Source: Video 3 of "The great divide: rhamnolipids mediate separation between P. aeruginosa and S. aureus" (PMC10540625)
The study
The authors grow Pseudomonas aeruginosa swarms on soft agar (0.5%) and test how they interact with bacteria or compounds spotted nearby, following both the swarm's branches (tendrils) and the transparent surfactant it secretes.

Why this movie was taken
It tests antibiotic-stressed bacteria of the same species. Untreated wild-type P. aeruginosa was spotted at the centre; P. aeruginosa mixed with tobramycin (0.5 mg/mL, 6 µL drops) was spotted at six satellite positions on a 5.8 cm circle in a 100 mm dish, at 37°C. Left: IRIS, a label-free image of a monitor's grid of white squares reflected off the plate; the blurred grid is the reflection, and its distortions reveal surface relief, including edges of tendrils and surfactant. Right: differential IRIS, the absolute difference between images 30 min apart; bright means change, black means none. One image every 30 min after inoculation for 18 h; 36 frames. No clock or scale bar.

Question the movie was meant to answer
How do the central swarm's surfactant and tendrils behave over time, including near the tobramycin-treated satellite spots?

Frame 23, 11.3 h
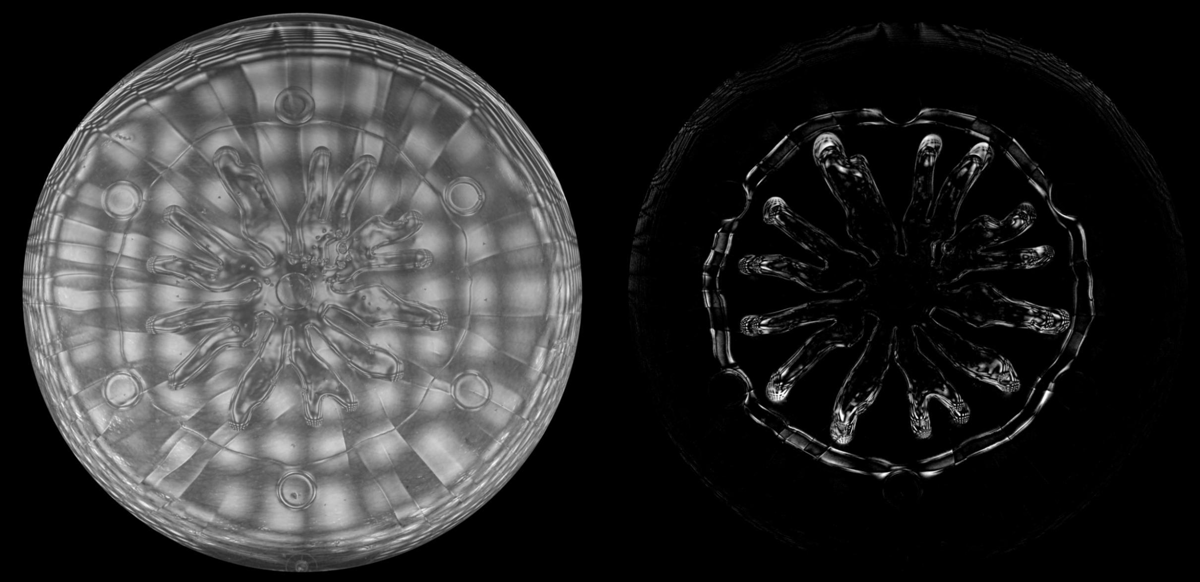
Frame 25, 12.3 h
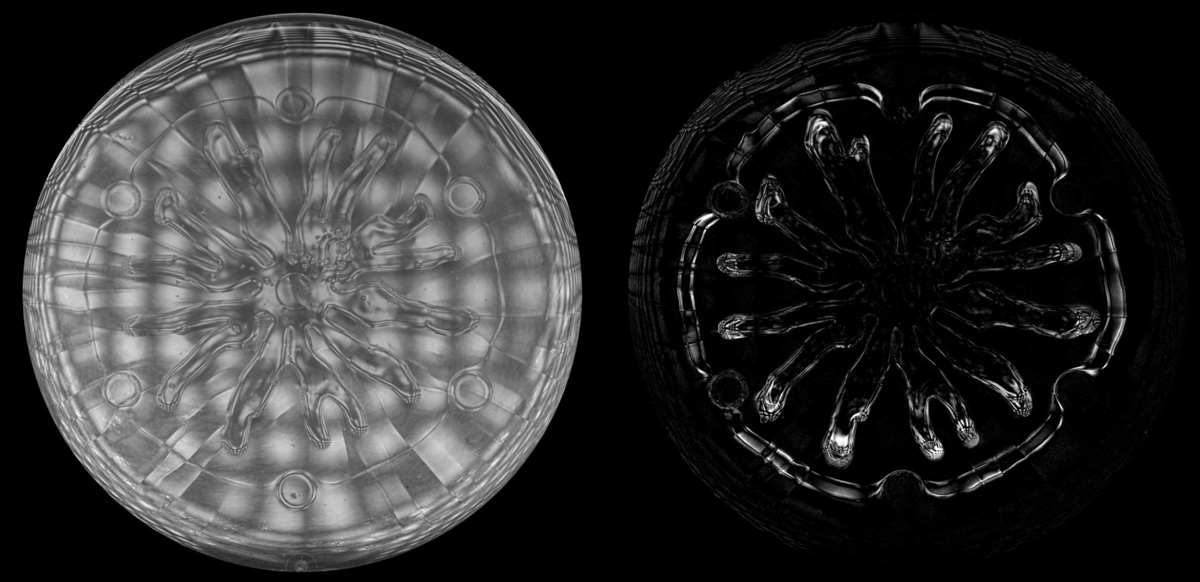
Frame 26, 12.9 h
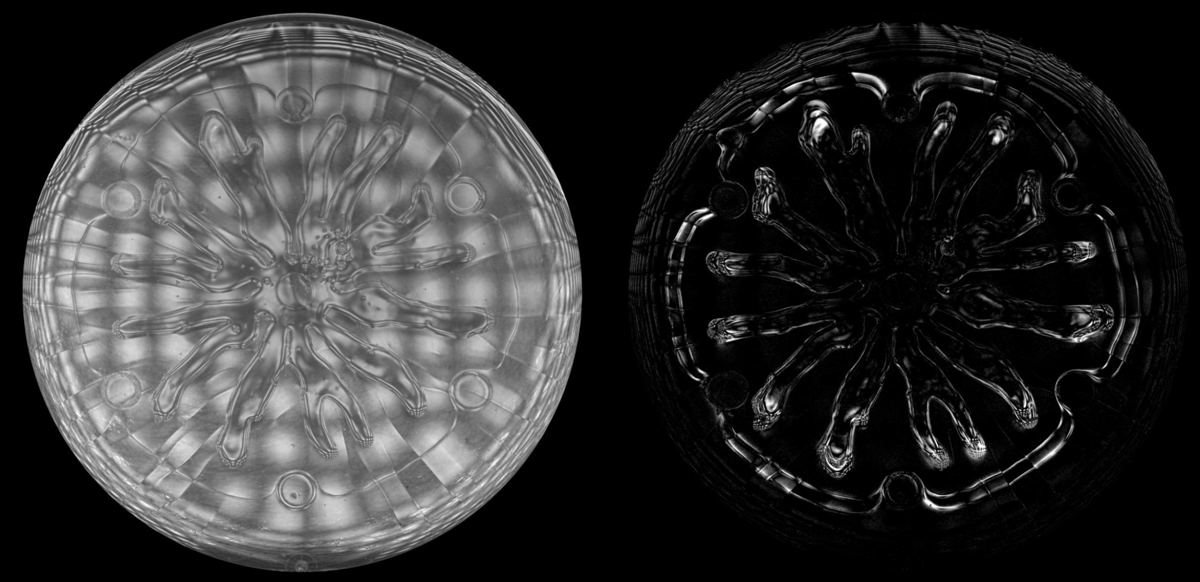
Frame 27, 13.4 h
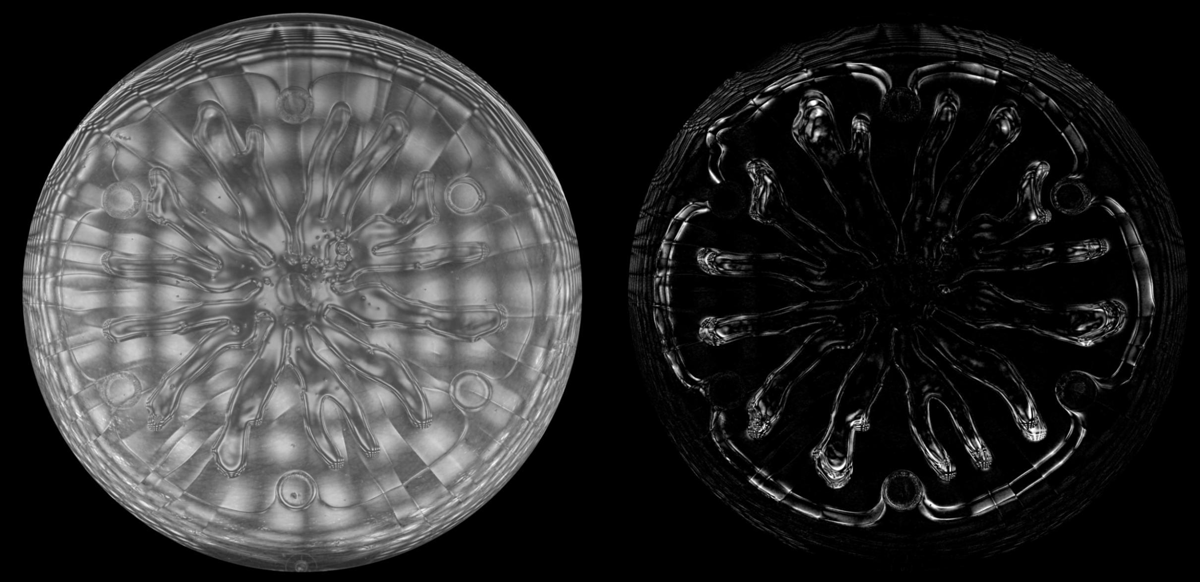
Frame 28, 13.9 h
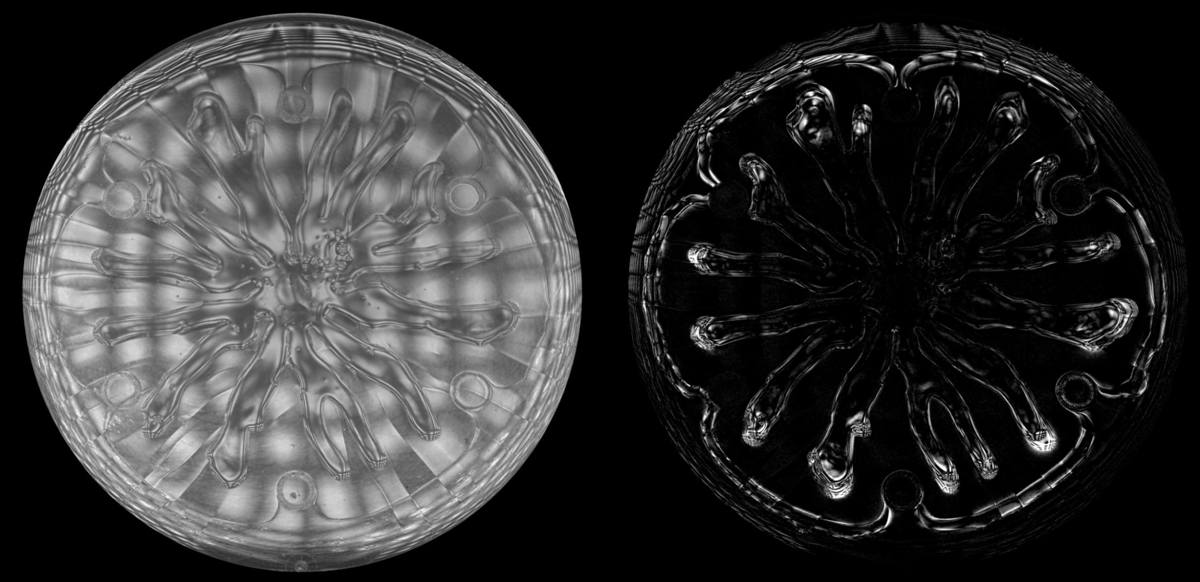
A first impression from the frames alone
Two-step response: the film is held at the treated spots about an hour before the tendrils turn. Seen: the film edge is indented at satellite rims from about 11.3 h, deep bays form by 12.3 h, and nearby tips start to veer only at about 12.3-12.9 h while still 2-4 mm inside the film. Several deflected tips keep advancing at about 2 mm per half hour, so they are steered rather than inhibited. Known from other work: stressed P. aeruginosa can over-produce PQS, and PQS repels tendrils. Inference: the bay may distort surfactant flow or surface tension and so carry the cell-laden liquid aside; the alternative is one diffusing cue that reaches film and cells at different times because the cells lag. The order is what would separate a physical route from direct sensing.

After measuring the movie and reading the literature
Surfactant stalls at treated spots before tendrils turn
On one plate the swarm's wet front stopped at the rim of all six antibiotic-treated spots, and the two tendrils aimed straight at a spot swerved about half an hour to an hour later, a delay expected simply because the front runs several millimetres ahead of the tendrils.

What cannot be settled comes first: with one plate, 30-minute frames and only two tendrils aimed at a spot, this movie cannot show what makes tendrils turn.

A Pseudomonas swarm spreads as a thin wet surfactant film with cell-filled tendrils behind it. The claim is that tobramycin-treated spots act in two steps, on the film first and on the tendrils about an hour later.

The first step is real. At 6 of 6 spots the film advances unperturbed to the rim at 10.8-11.3 h and stops there. The 'bay' is the arrested contact left behind while the flanks keep moving: at upper right it deepens by about 2.4 mm per frame, the speed of free film. Midway between spots the same measure stays near zero.

The second step is resolved in 2 of 7 tips tracked near spots. The upper-right and upper-left tips, aimed at their spots, veer by 11.8 h, 0.5-1 h after arrest and earlier than stated, and come no closer than 4.1 and 4.7 mm to the spot centre. Lower-left, lower-right and bottom-right tips shift no more than tips far from any spot. One bottom tip drifts toward its spot, and tips passing the top spot barely turn beside a deep bay. Tips keep moving at 1.7-2.1 mm per frame.

The delay has an ordinary cause. At upper right the film leads by about 4.5 mm and the tip makes about 1.8 mm per frame, so any zone around the spot meets the film first (inference). Film-first order recurs at 3 of 4 spots examined in the PDMS, PQS and S. aureus movies. At 5 mM PQS it is unresolved, nearly simultaneous. The rhamnolipid-deficient strain shows neither bay nor repulsion. Since inert PDMS gives the same order, order cannot separate physical steering from sensing.

The paper already reports this film deflection and argues that it redirects tendrils, calling the events concomitant and leaving sensing open (Figs 5, 6, S6). Its end-point plates show that tobramycin alone, and treated cells lacking pqsA and rhlAB, do not repel, so a bare drop rim is an unlikely cause and a pqsA product is needed. Two related papers describe the leading film and the redirection idea. Only the delay is left as new.

One detail merits finer imaging: the two head-on tips turn on ground already covered by film and go on curling after the film has closed behind the spot, so the bay edge may not be the only guide.

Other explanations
(1) A diffusing cue sensed by cells contributes (about 40%; not exclusive). FOR: turns on film-covered agar; near-simultaneous turn at 5 mM PQS; Fig. 1 shows treated delta-rhlAB repels but treated delta-rhlAB delta-pqsA does not, so a pqsA product is needed, though it could act physically. AGAINST: inert PDMS also repels. Untested here.
(2) Causal two-step, bay triggers turning about an hour later (about 20%). FOR: order clear at 5 of 6 spots examined closely (2 here, 3 elsewhere); no bay and no repulsion with delta-rhlAB. AGAINST: delay is 0.5-1 h and explained by lead and speed; unresolved at 5 mM PQS; top-spot tips barely turn beside a deep bay (they were not aimed at it).
(3) Raised or dried drop rim alone pins film and turns tips (about 7%). FOR: arrest exactly at the rim. AGAINST: water with tobramycin gives zero repulsion and so does the treated double mutant (Fig. 1C, D); water and DMSO do not deflect film according to the paper. Rim pinning of the film alone is not excluded, as those plates have no film time-lapse.
(4) Chance drift. Excluded for UR (about 45 deg turn, head-on arrest), unlikely for UL, not excluded for LL, LR and bottom.

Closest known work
Nearest: PMC10540625 (source, opened): same movie, film deflection and proposed physical route. Left as new: only the 0.5-1 h film-to-tip delay in 2 tips and arrest exactly at the rim, with an ordinary geometric cause; the paper calls the events concomitant.
PMC10327653 (opened at passages): film and tendrils are distinct layers growing in lockstep; says PQS and other molecules alter film 'and concomitantly' tendrils. No delay in the passages read.
PMC10540860 (review, opened at passages): tendrils are constrained to the film, so film deflection redirects them; sensing not ruled out. No delay in the passages read.
PMC6832071 (Bru 2019, not opened; cited by the above): PQS from stressed cells repels tendrils.

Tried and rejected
Automatic film tracking failed at the top reflection and at faint lower-right segments; those rays were discarded for kymographs. Tip onset at LL, LR and bottom rejected because control drift is as large. Order as a test of physical steering versus sensing rejected: inert PDMS shows it too. PQS 5 mM was re-examined as a further repeat and did not show a clear lag; it is counted as unresolved. My first draft said a drop rim could be a 20% cause and that no tobramycin-only control existed; Fig. 1 has one as an end-point, with zero repulsion, so this was lowered. PQS frames 25-26 and S. aureus 26-27 have exposure jumps; raw panels were used.

